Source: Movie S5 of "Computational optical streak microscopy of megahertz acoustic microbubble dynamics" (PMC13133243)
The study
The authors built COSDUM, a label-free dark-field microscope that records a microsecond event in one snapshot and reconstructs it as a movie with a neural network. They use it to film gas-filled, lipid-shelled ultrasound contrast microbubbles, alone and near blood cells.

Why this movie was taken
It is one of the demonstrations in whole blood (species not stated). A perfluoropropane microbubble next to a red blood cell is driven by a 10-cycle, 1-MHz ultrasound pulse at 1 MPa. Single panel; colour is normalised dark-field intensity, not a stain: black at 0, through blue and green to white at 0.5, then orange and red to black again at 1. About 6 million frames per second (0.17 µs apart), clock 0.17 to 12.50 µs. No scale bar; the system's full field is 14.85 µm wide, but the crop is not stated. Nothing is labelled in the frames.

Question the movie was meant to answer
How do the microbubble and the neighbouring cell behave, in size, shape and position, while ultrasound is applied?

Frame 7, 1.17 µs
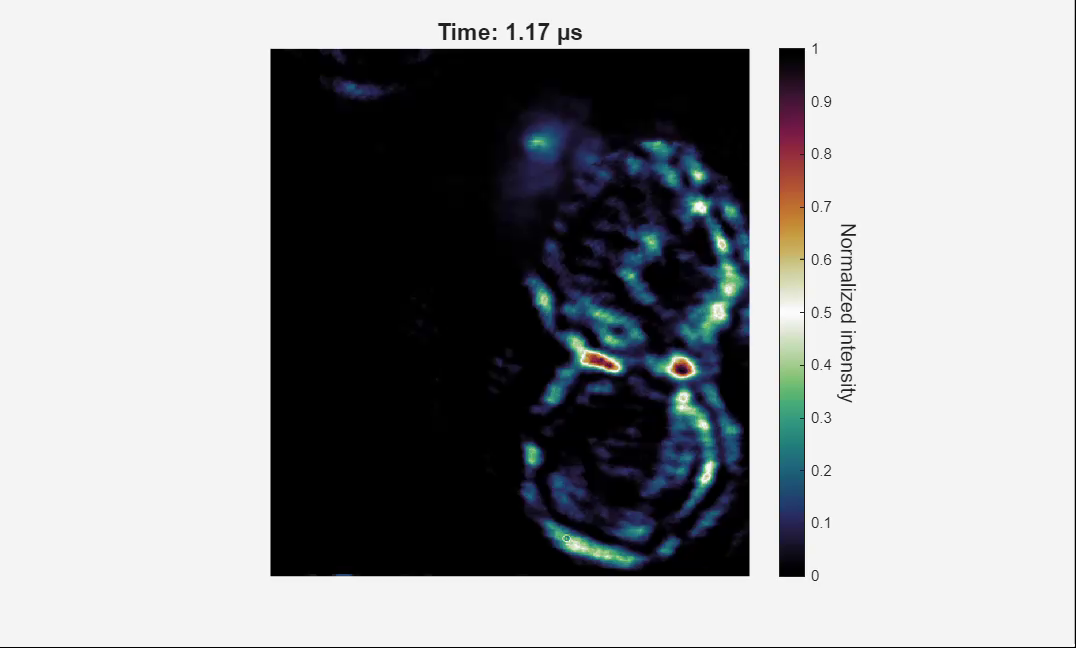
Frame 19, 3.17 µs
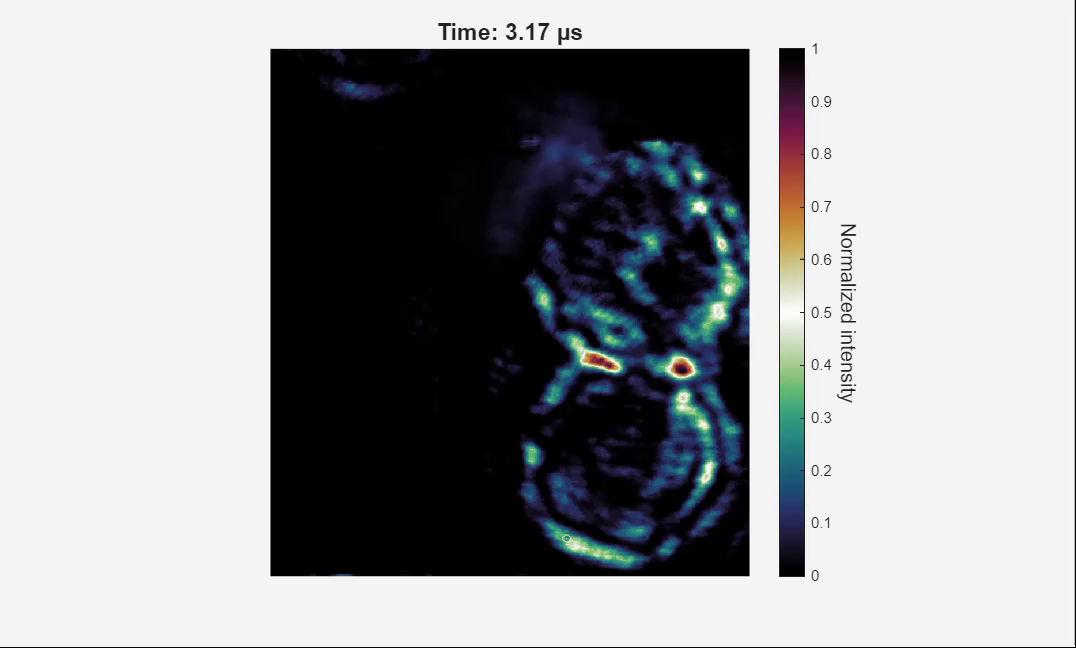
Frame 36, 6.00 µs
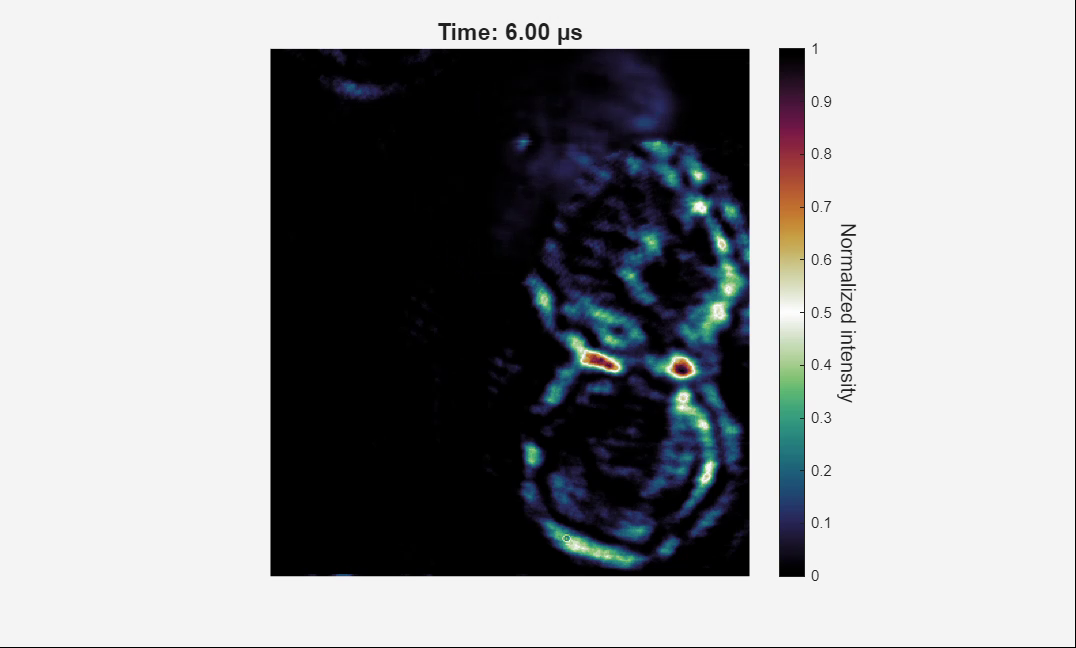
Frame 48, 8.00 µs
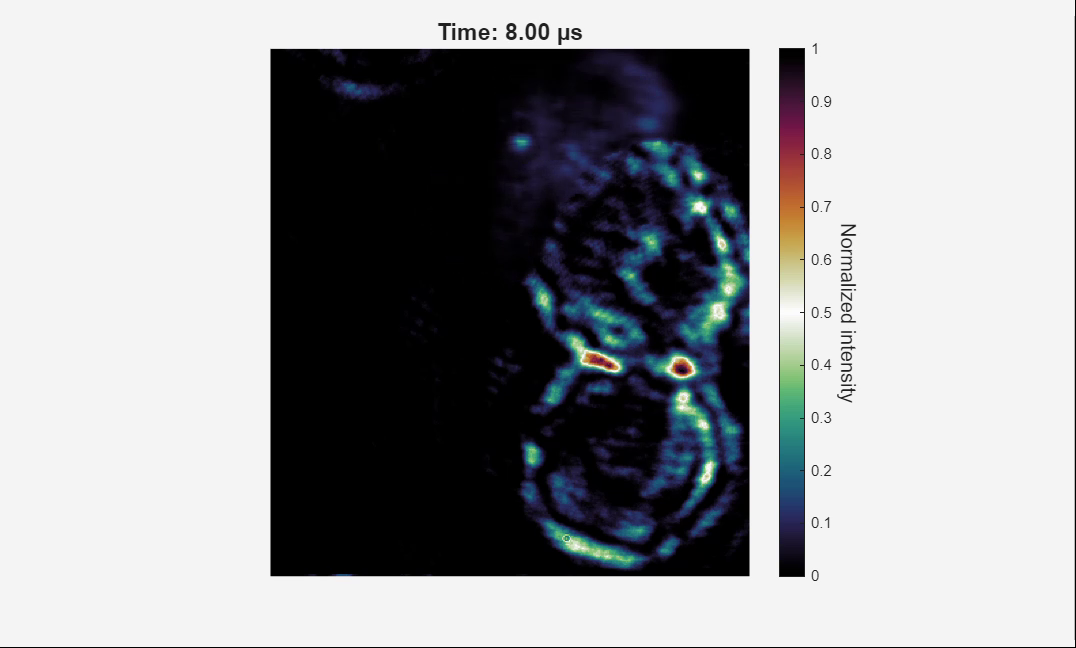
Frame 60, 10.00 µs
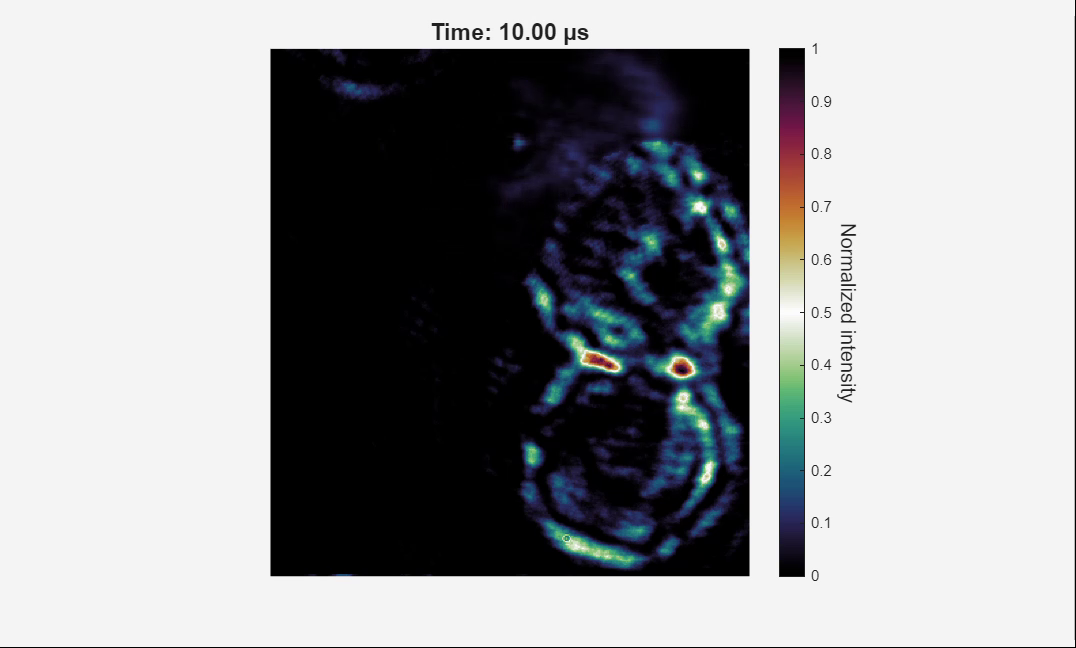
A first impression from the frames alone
The two ends of one bubble pulse about a quarter-cycle apart, always in the same order. Seen: in every hollow swelling from 2.50 to 10.50 µs the flank end brightens and fades first, and the end over the cell's top follows by about 0.2 µs (frame 39 or 45 flank-bright, frame 41 or 47 top-bright with the flank almost gone). Known: a bubble far smaller than the roughly 1.5 mm acoustic wavelength sees nearly uniform pressure, so propagation across it cannot cause this lag. Inference: the gas may slosh along the cell, a volume pulsation may be mixed with a shape or translation mode out of phase with it, or two coupled gas bodies may have different resonances. The background describes no phase-lagged pulsation around a cell. The two ends could also be optical glints from opposite walls of one bubble, in which case the lag would report rocking or translation.

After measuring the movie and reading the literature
Bubble hugging a red cell swells end-to-end, lagging
In one movie, a gas microbubble wrapped around a red blood cell did not swell and shrink all at once: in each of eight successive ultrasound cycles the end along the cell's side went first and the end over the cell's top followed about a quarter of a microsecond later.

Contrast bubbles push on cells by swelling and shrinking about a million times a second, and near a wall or cell they are known to do so unevenly. Here one bubble expands into a crescent around the shoulder of a red blood cell. The first reader thought the crescent's ends beat out of step. In this movie they do; why is untested, since the streak axis was never reversed and the authors' network was not available for simulated bubbles.

I turned colours back into intensity and followed each end. In 8 of 8 cycles from frame 19 the end over the cell's top trails the flank end by 0.248 ± 0.012 µs, a quarter of the 1-µs period; rise, peak and fall are delayed alike. Lit area and edge positions agree, at 0.23 and about 0.30 µs. In frames 41 and 47 the flank is nearly empty while the top is bright. The delay is smaller in the first two cycles.

Artefact is the serious worry with a streak camera and neural network. In the paper's control, 12 of 12 flashed particles agree within 0.008 frame, and phase here does not follow the streak axis. None of three other bubbles shows a steady delay of this size: their rims differ by 0.2 to 0.5 frame on average, against 1.4 to 1.8 here. They are not perfectly in step, however. The bubble beside a platelet drifts between -0.68 and +0.58 frame, and the isolated one at 1 MPa reaches about 0.5 frame just before collapse. Lesser lopsided timing therefore needs no red cell. The centre-to-rim part of the pattern is ordinary, since a free bubble hollows out in the same way.

My preferred reading, at about even odds, is one bubble whose pulsation is mixed with a translation or lopsided shape motion a quarter cycle behind. The centre of light shuttles in an open loop, and a blob remains nearer the cell. The half-frequency modes known on cells would alternate between cycles; this does not. Two gas bodies remain a strong rival: two remnants are left and phase is nearly flat at each end. Sound crossing the bubble is far too quick.

Fig. 5 prints the frames and the text reports asymmetry and wrapping, but I found no mention of the delay. Coupled pulsation and translation near boundaries are established. What is new is the drive-locked delay along a single cell, in one cropped bubble: a new case of a known kind.

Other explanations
1. Two gas bodies (fragment, daughter, or out-of-plane partner) with different timing, about 25%. For: two remnants, a compact spot and a diffuse blob; near troughs 61 and 67 a thin top arc looks detached; two comparable components; near-flat phase at each end with the change between them. Against: one continuous body in frames 8-10; no sharp step or dark gap at full swelling. Not excluded.
2. Streak/reconstruction artefact, about 13%. Against: in S1 12 of 12 particles agree within 0.008 frame; S5 phase is not a ramp along the horizontal streak axis (linear x explains 29%, earliest phase mid-crescent); 3 of 3 other bubbles lack a steady lag of this size. For: S1 is a sparse, easy scene; a dim extended object over a bright textured cell is harder; no reversed-axis or simulated test.
3. Optics: glints, defocus or out-of-plane motion of an in-phase bubble, about 11%. For: dark-field brightness depends on wall angle and the interior darkens at full swelling; S4 shows the same centre-to-rim phase pattern, so that part is ordinary. Against: edges and lit area at the two ends also move at different times, though these are thresholds on the same light.
4. Sound propagation, below 1%: about 7 µm at 1.5 mm/µs is about 0.005 µs, fifty times too short (established knowledge).
5. Noise or choice of patch, about 1%.

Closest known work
NEAREST OPENED: PMC11999868 (passages), cyclic jetting of single microbubbles on cells at 1 MHz. Same: 1 MHz, contact with a cell, asymmetric collapse, a model coupling pulsation to translation, and an l=1 rigid-body mode. Differs: that mode runs at half the drive frequency; endothelial monolayer or gel substrate, motion normal to it. LEFT AS NEW: a delay locked to the drive frequency between two ends of one gas crescent along one red cell, seen in one bubble.
PMC13133243 (source, opened in parts): same event; anisotropy reported, delay not.
PMC11822036 (opened, passages), galloping bubbles: coupled shape modes move a bubble along a wall; differs by 40 Hz, large bubbles in a vibrated chamber, nearly constant volume.
PMC10565720 (opened, passages): ultrafast cell strain beside microbubbles; nothing on end-to-end delay in the passages found.
Abstract only: PMC10826304 (coupled pulsation, translation and deformation, two bubbles) and PMC10456507 (two contacting bubbles self-propel), both; PMC9730221 (two-bubble collapse near a cell, simulated), a check.
Not read: Zhao, Ferrara & Dayton 2005 on asymmetric oscillation of adherent agents and Dollet 2008 on nonspherical oscillations, both cited in PMC11999868; either could narrow the novelty.

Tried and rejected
Rejected: linear streak-axis ramp; fixed timing error across the field (S1); moving cells; half-frequency alternation (same order every cycle).
Controls, with what went against the reading: rim phases averaged over the pulse span 0.2 frame in S3, 0.53 in S2 and 0.24 in S4 outside the platelet sector. But averages hide single cycles: S4 lags run from -0.68 to +0.58 frame and drift steadily through zero, and in S3 the right side leads the left by about 0.5 frame in the last two swellings before collapse (centroids computed by hand from the values printed in a check, frames 25-28 and 31-32). S3 is isolated, so lopsided timing at this smaller size does not need a cell. I first described the S5 phase as smooth rather than plateau-like; the column medians in a check do not separate those, so that argument against two bodies is withdrawn.
Two attempts at S1/S2 read the wrong colour-bar columns and gave empty maps; redone.
Not done: authors' network on simulated bubbles; reversed streak axis; outline fit (bubble leaves the panel).

